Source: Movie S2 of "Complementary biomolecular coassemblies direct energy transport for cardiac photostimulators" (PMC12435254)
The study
The authors make films from two peptides carrying light-absorbing units, a donor (DGREFEF-4T) and an acceptor (KFKF-PDI), intended to turn light into a stimulus for heart cells without genetic modification. They culture heart muscle cells on these films and test their response to light.

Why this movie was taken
It films neonatal rat ventricular myocytes (NRVMs) on the mixed peptide film, on a PEDOT:PSS conductive polymer layer, during 415 nm light pulsed at 2 Hz. Movie S1 has the matching caption for before light; Movies S5 and S6 show cells on glass. Single panel, transmitted-light view; no fluorescent marker is stated, and the blue tint is not explained. The yellow printed clock runs from 0 to about 300 s (about 5 min), with printed spacing of 34.088 ms. The file has only about 490 distinct frames, about 0.6 s apart if evenly spread, so fast movements may be missed. Scale bar 100 µm.

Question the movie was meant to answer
Do the cells on the peptide film move or contract during pulsed light, and does this change over the recording?

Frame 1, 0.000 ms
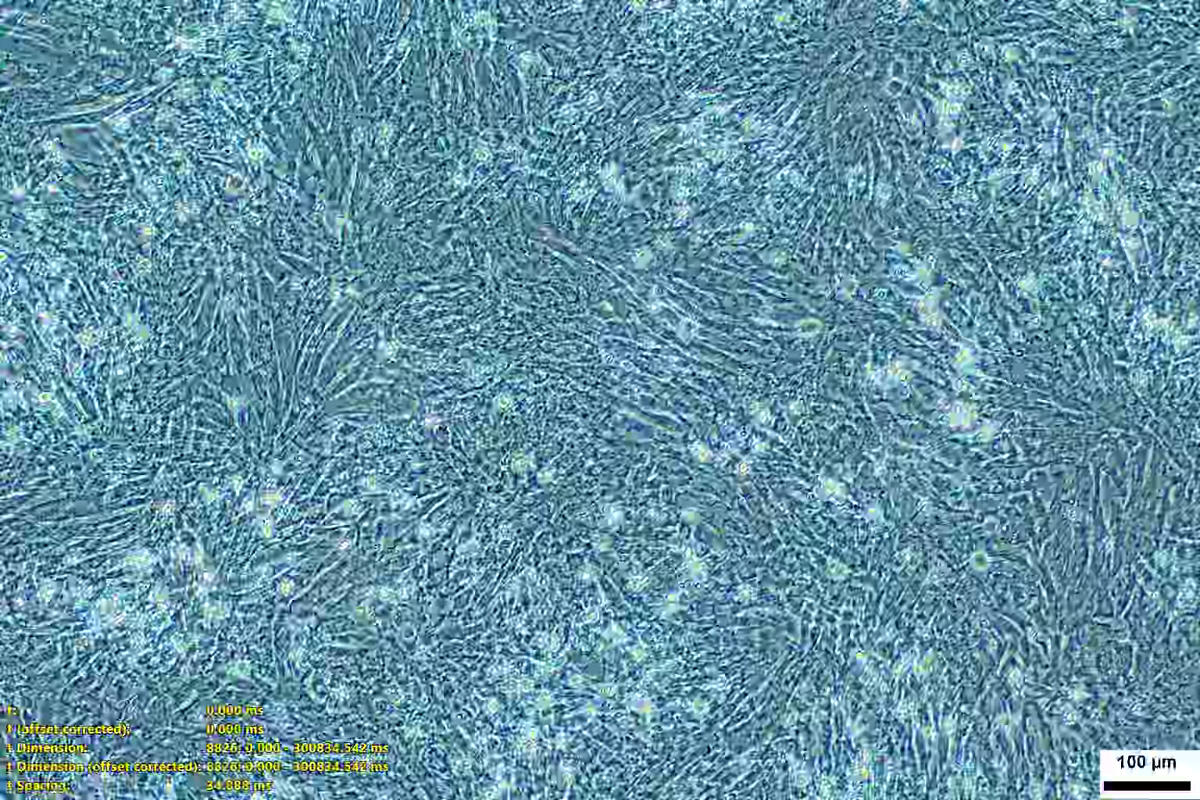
Neonatal rat ventricular myocytes form a crowded, probably confluent sheet over the peptide film, packed into locally aligned bundles whose direction changes from one patch to the next. Such alignment sets the axis along which myofibrils would pull. Cardiac fibroblasts, common in these preparations, may be mixed in, and shape alone cannot separate them here. The rounded, refractile bodies scattered over the sheet are probably dead or poorly attached cells left from isolation.

In cultured myocytes generally, depolarization opens L-type calcium channels, the entering calcium triggers release from the sarcoplasmic reticulum, and sarcomeres shorten. Gap junctions pass the action potential onward, so a connected sheet can beat together, often spontaneously. The experiment asks whether the donor-acceptor film can feed into this chain. Absorbed light should separate charge, which might depolarize the overlying membrane; local heating or photochemical products are other possible routes. Pulses at 2 Hz offer one stimulus every 500 ms, so capture would mean one beat per pulse.

At time zero the sheet looks continuous and spread, with no obvious large gaps or widespread detachment. One still cannot show whether it is beating or relaxed. Usable views fall 0.545 s apart, so a steady 2 Hz rhythm would appear slowed to one cycle every 6 s, and other fast rhythms would also show at a false, slower rate.

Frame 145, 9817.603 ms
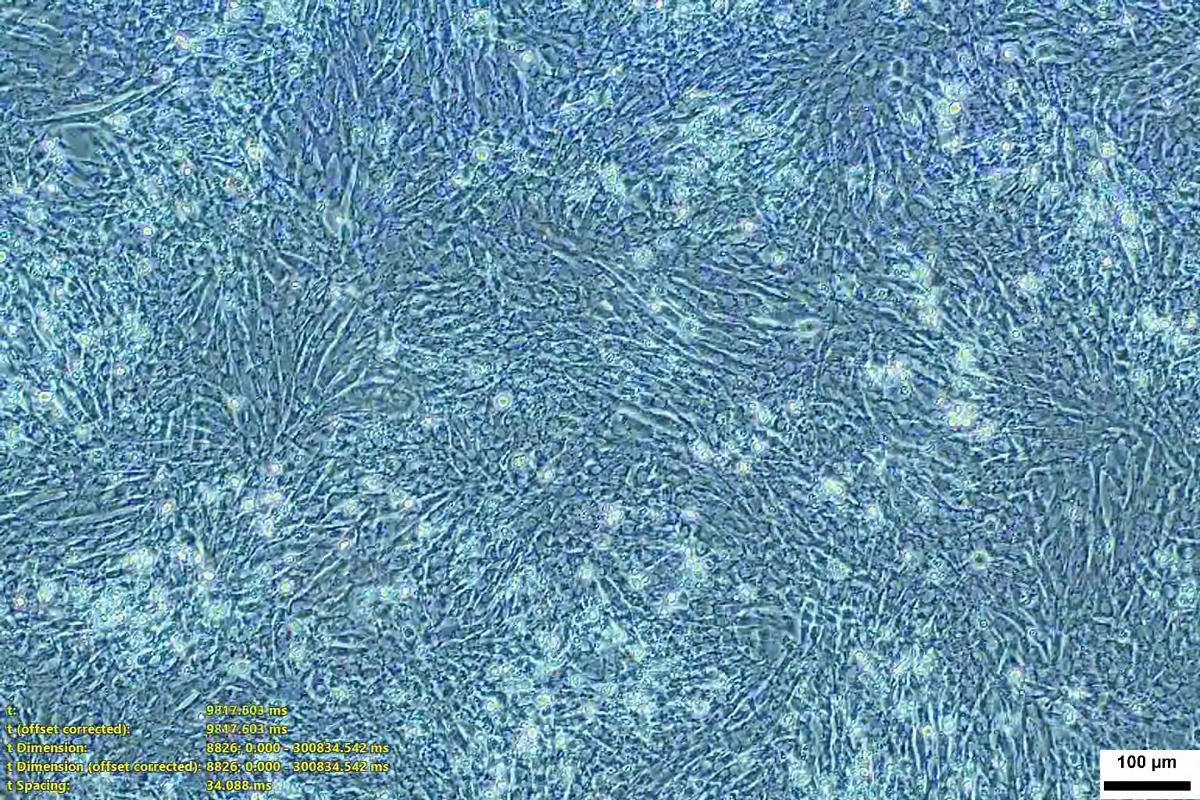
The myocyte sheet lies mechanically still over these first 9.8 s, with no visible shortening, lasting displacement or detachment. The fan of elongated cells, the neighbouring aligned bundles and the rounded bodies keep their spacing to within about 0.2 µm. That argues against a sustained contracture, which prolonged high calcium could cause, and against regular beating of any size, although a rare twitch between views could go unseen.

The 415 nm light first reaches the view near 7.6 s, strongest over the upper sheet, covers the whole field at 8.2 s and again touches mainly the upper sheet at 9.8 s, as expected if pulses leak into the camera during its exposure; it is not a cell signal. Each view falls about 45 ms later in a 2 Hz cycle than the one before, so the unlit views before 7 s should have sampled a whole cycle. The train was therefore probably switched on during this interval, not before it. If the film is separating charge in these first pulses, its effect on the membrane is not yet enough to make the sheet shorten.

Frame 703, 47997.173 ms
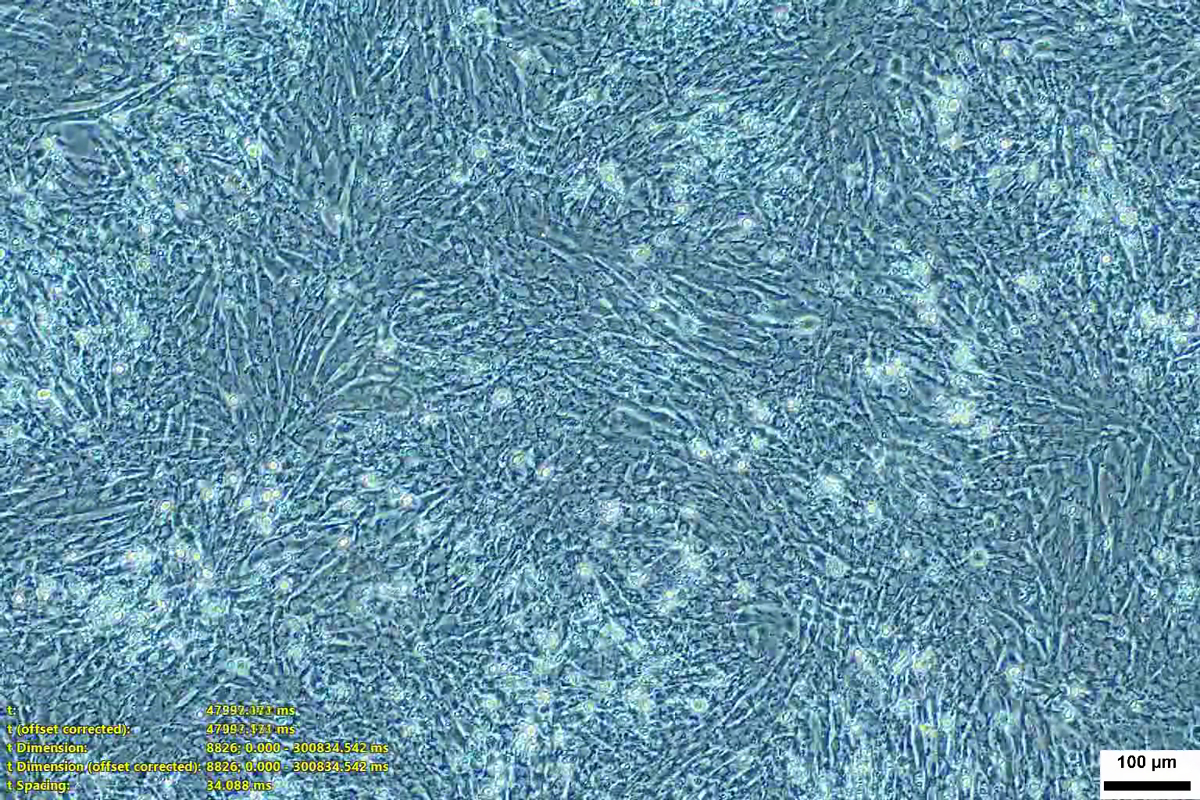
The myocyte sheet stays mechanically still through about 38 s more, showing no beating, lasting shortening, retraction or detachment. The fan of elongated cells and the bundles beside it keep their spacing to within about 0.2 µm, while the whole sheet slides together by roughly 3 µm, as expected from drift of the dish or stage. If the pulses ran throughout at 2 Hz, the cells have received roughly 75 of them without overt blebbing, rounding or contracture, so no gross photodamage or sustained calcium overload shows in their shape.

Light returns clearly every 6 s or so, which is how a 2 Hz train should look at this sampling. The views therefore step through the whole pulse cycle several times. In cardiomyocytes generally, shortening lags excitation by tens of milliseconds, so the unlit views after each pulse are where a paced twitch should appear, yet no local movement is seen there. One beat per pulse is therefore unlikely so far. The film may be failing to bring the membrane to threshold, or the cells may not yet be excitable enough to respond.

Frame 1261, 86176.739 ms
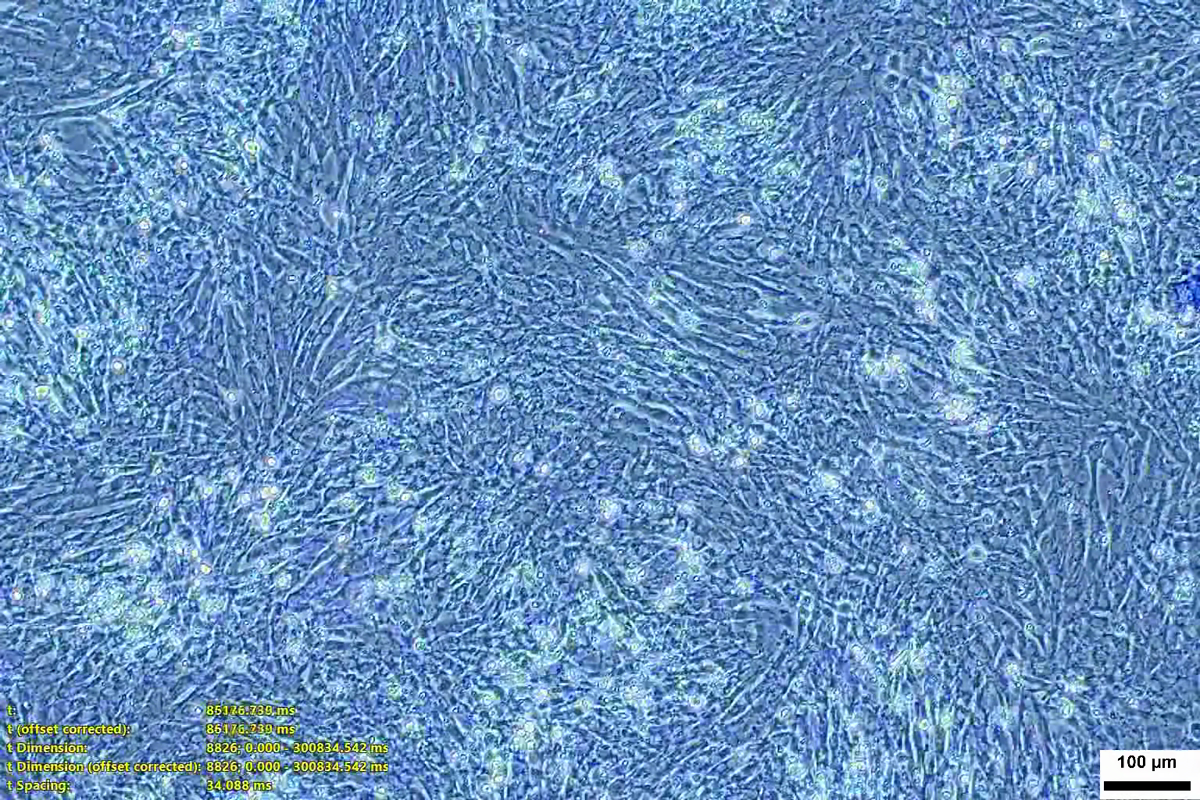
The myocyte sheet still shows no beating and no lasting mechanical change over these 38 s. The fan of elongated cells and its neighbouring bundles keep their spacing to within about 0.2 µm, while every patch of the sheet travels the same way by about 4 to 5 µm. Contraction would draw neighbours toward one another, so this shared slide is most likely drift of the dish or stage.

Pulsed light returns near 80 s and 86 s, so stimulation is still running, with roughly 75 more pulses if it was continuous. The cells remain spread and connected, without the retraction expected from sustained calcium overload, so the dose looks tolerated so far. Lit and unlit views sample the whole pulse cycle and all look the same, which fits a film whose photoresponse leaves the membrane below threshold better than twitches that happen to relax before each view. No progressive build-up of contraction is visible.

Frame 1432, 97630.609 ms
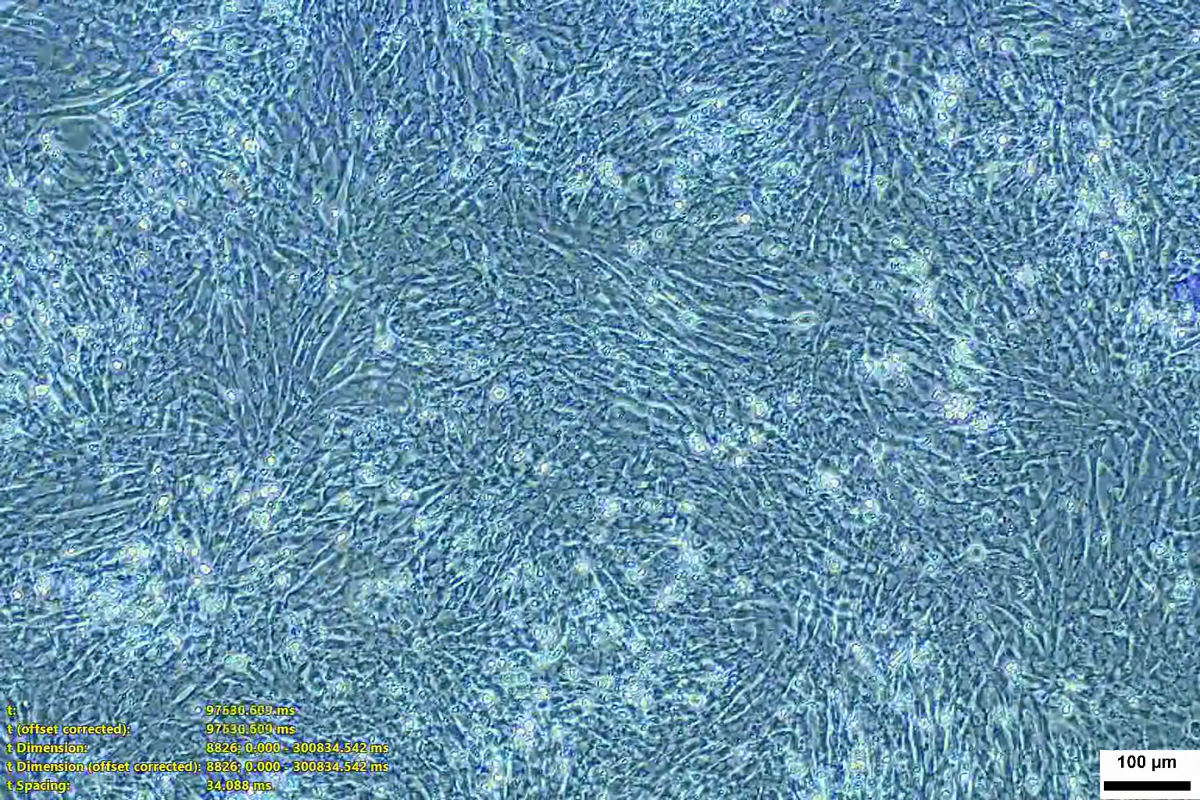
The myocyte sheet begins to contract in this interval. Until about 95 s neighbouring cells keep their spacing to within measurement noise; in the views at 95.4 and 96.0 s many patches of the sheet shift by small amounts in their own directions, then return by 96.5 s. The movement is tiny, about 0.2 to 0.3 µm in the most mobile patches, but opposed shifts in different patches, followed by recovery, are what a coordinated twitch of a coupled sheet should produce and what dish drift cannot.

The pulses had been running for close to 90 s by then, roughly 175 of them if the train was continuous, so this is not a response to the first pulses. A slow influence could bring a resting sheet to threshold: repeated small depolarizations, gradual warming near the film, or accumulating photochemical products. A spontaneous pacemaker that simply woke up at this moment would look the same.

Light covers the upper sheet at 91.6 s and the whole field at 92.2 s, before the first movement. Partial coverage probably reflects a pulse caught partway through camera readout, so it does not mean that only some cells were stimulated.

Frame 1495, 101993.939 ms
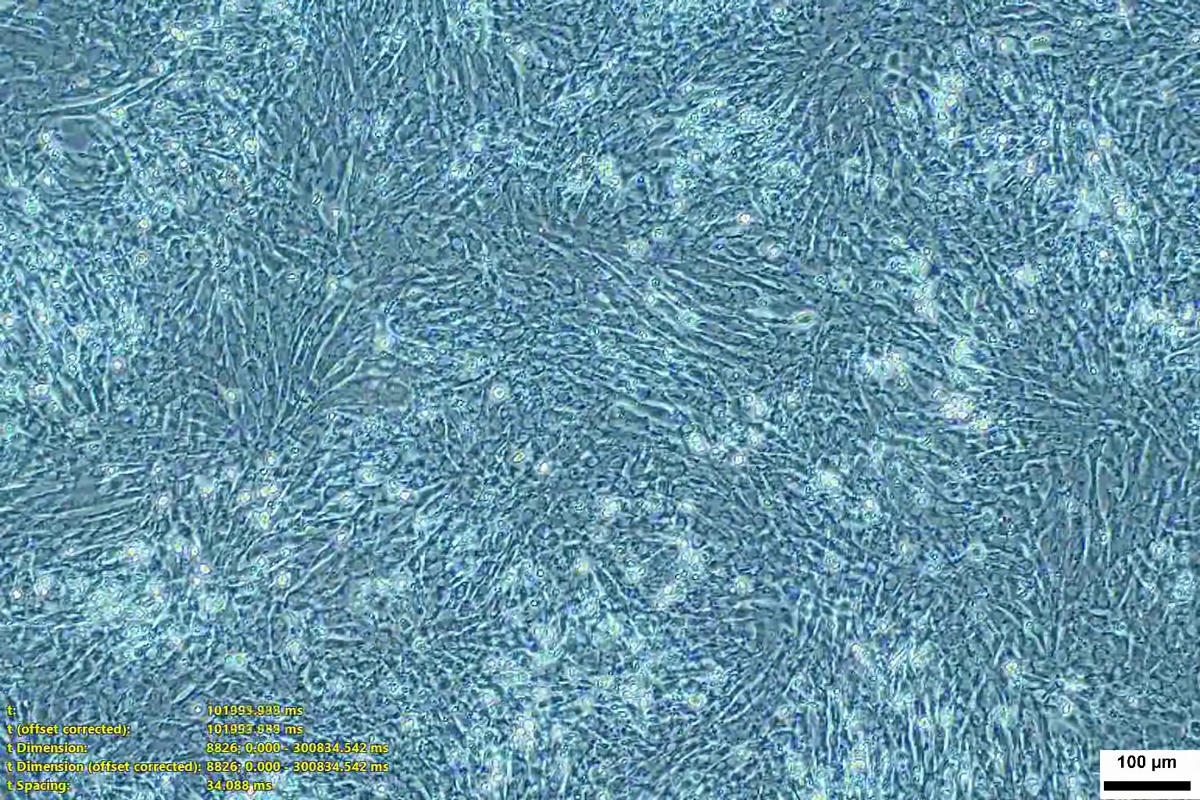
The myocyte sheet keeps twitching weakly. Patches across the field are displaced near 98.2 to 98.7 s and again near 101 s, and go back toward rest between, with shifts of only about 0.3 µm in the most mobile places. Repeated shifting and recovery in the same patches suggests that a wave of excitation is now recruiting sarcomeres in many coupled cells, though weakly: probably few cells contribute, or each releases little calcium.

The timing does not fit one beat per pulse. Distinct views fall about 0.545 s apart, so each catches a 2 Hz cycle roughly 45 ms later than the last, and steady one-to-one capture should appear as a slow-motion twitch repeating every 6 s, as the pulse light does near 92 and 98 s. The movement instead repeats after roughly 2.5 s. The true rate cannot be read directly, because about 0.4, 1.4 or 2.2 beats per second would all look like this. The beating therefore seems to follow its own rhythm, even if the light helped to start it.

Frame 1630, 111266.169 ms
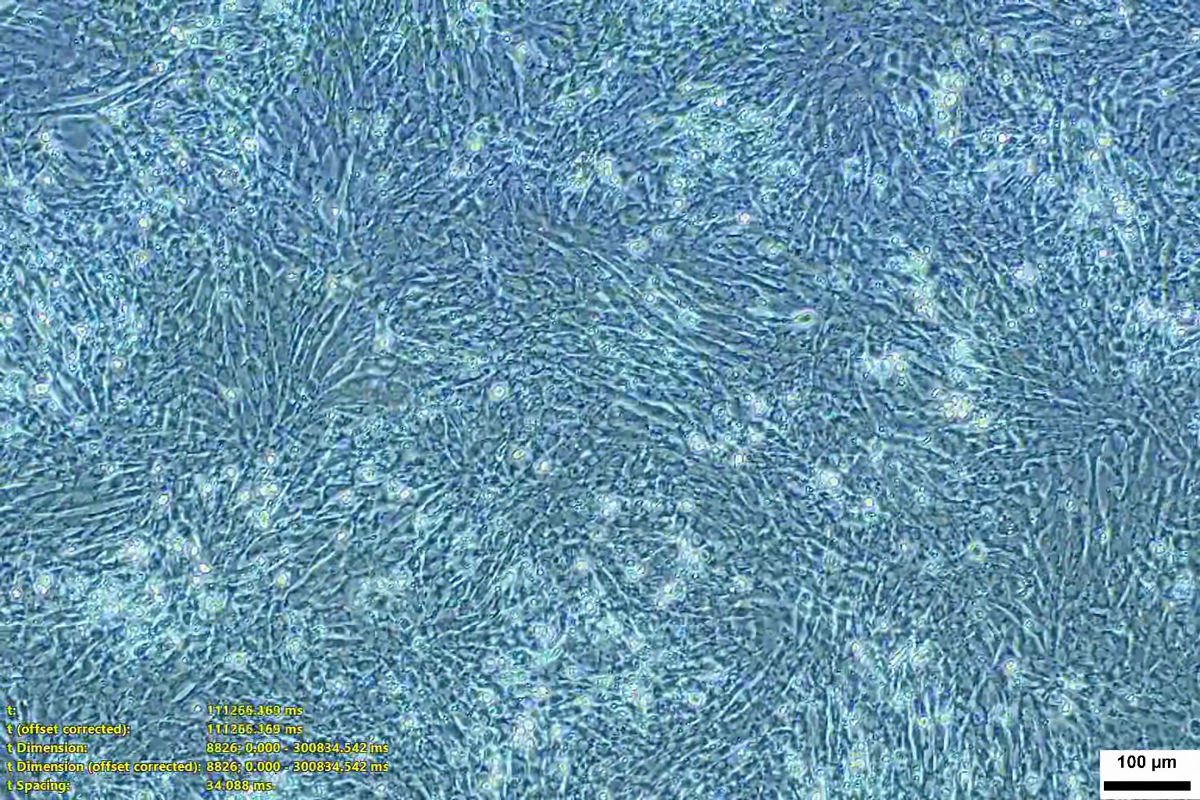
The myocyte sheet's contractions grow. Displacements appear near 103.6, 106.4, 109 and 111.3 s, with recovery between them, and the most mobile patches now move about 0.5 µm, clearly more than at the start of the beating. Growth of this kind could mean that more cells join the beat through gap junctions, or that each beat releases more calcium as the sarcoplasmic reticulum refills in a sheet that had been at rest; the movie reports neither.

The pulse light is seen over the field near 104.2 and 110.2 s, 6 s apart as expected for 2 Hz. The movement is near its peak in the first of these lit views and partly relaxed in the second, so the cells are not held at one point of the pulse cycle. A rhythm locked to each pulse should repeat every 6 s in these views, and this one repeats after a little over 2 s. Light-paced capture at 2 Hz is therefore unlikely, while a slower influence of the light on an intrinsic rhythm remains possible.

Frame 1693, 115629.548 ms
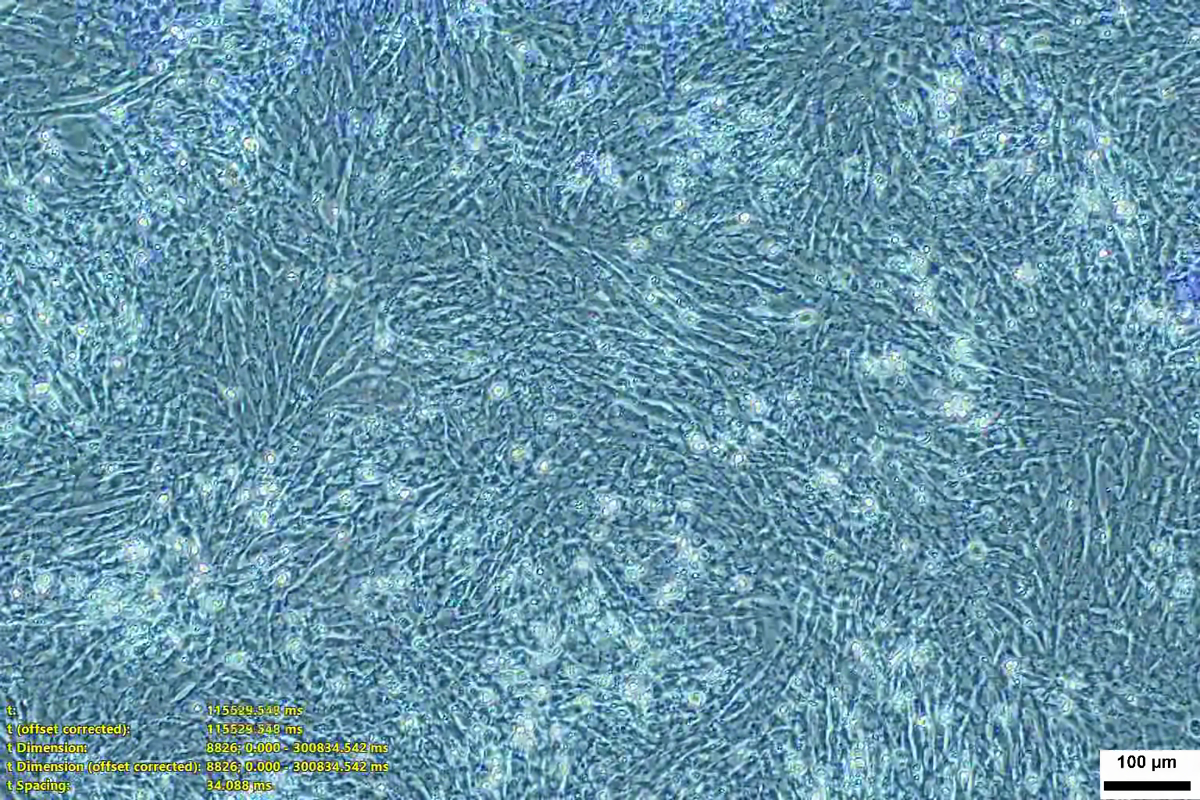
The myocyte sheet goes on beating, with displaced views near 111.3, 113 and 115.6 s and relaxed ones between. The most mobile patches shift by about 0.6 µm, while many cells move less than 0.3 µm. Because each cell is tied to its neighbours as well as to the film, forces in a confluent sheet partly cancel, and only places where stronger or better aligned cells outpull their neighbours move visibly. The small size of the movement therefore does not measure how hard the cells contract.

Light touches the upper edge of the sheet at 115.6 s and covers it just after, which supports the repeating 6 s cycle. A weaker flush over the field near 112.4 s lies off that cycle and is perhaps smeared by video compression. The beats come about every 2.2 s in these views, faster than the returning light, so they still do not follow each pulse. The sheet relaxes between beats, which fits calcium being taken back up normally, without a sustained rise.

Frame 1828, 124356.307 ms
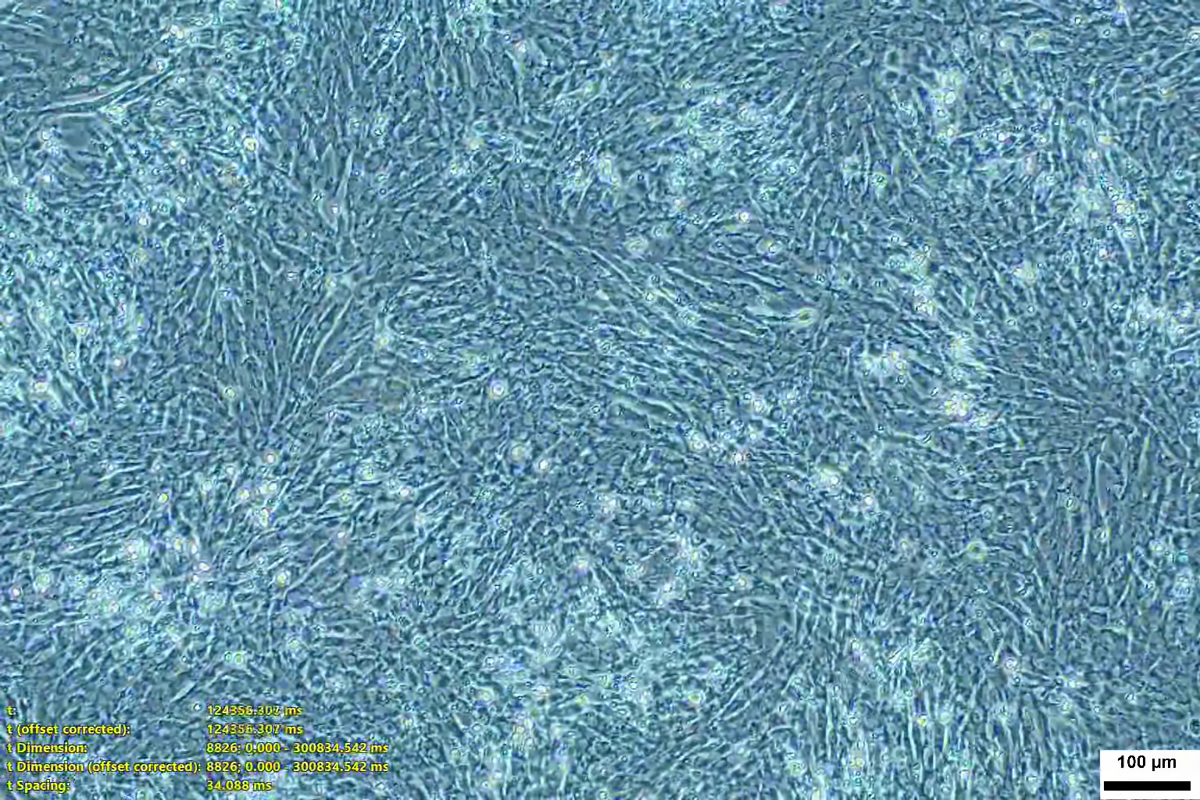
The myocyte sheet beats more strongly still. Displaced views recur near 115.6, 117.8, 120, 121.6 and 124.4 s, about every two seconds as sampled, and the most mobile patches now shift by about 0.8 µm. The same patches move along the same axes each time, so the beat probably recruits the same mechanically linked cells rather than wandering contractions of separate islands.

Light returns to the sheet near 122.2 s, about 6 s after its last appearance, and the beat keeps its own shorter spacing. As sampled, the rhythm fits about 0.5, 1.35 or 2.3 beats per second, none of them exactly the pulse rate. Cultures of neonatal rat myocytes beat spontaneously, at about 129 beats per minute in one warm, three-day-old preparation [PMC3440323], so an intrinsic pacemaker is a reasonable source. The light could still be biasing that pacemaker, for example by a small lasting depolarization or by slight warming; the movie shows the beat but not its trigger.

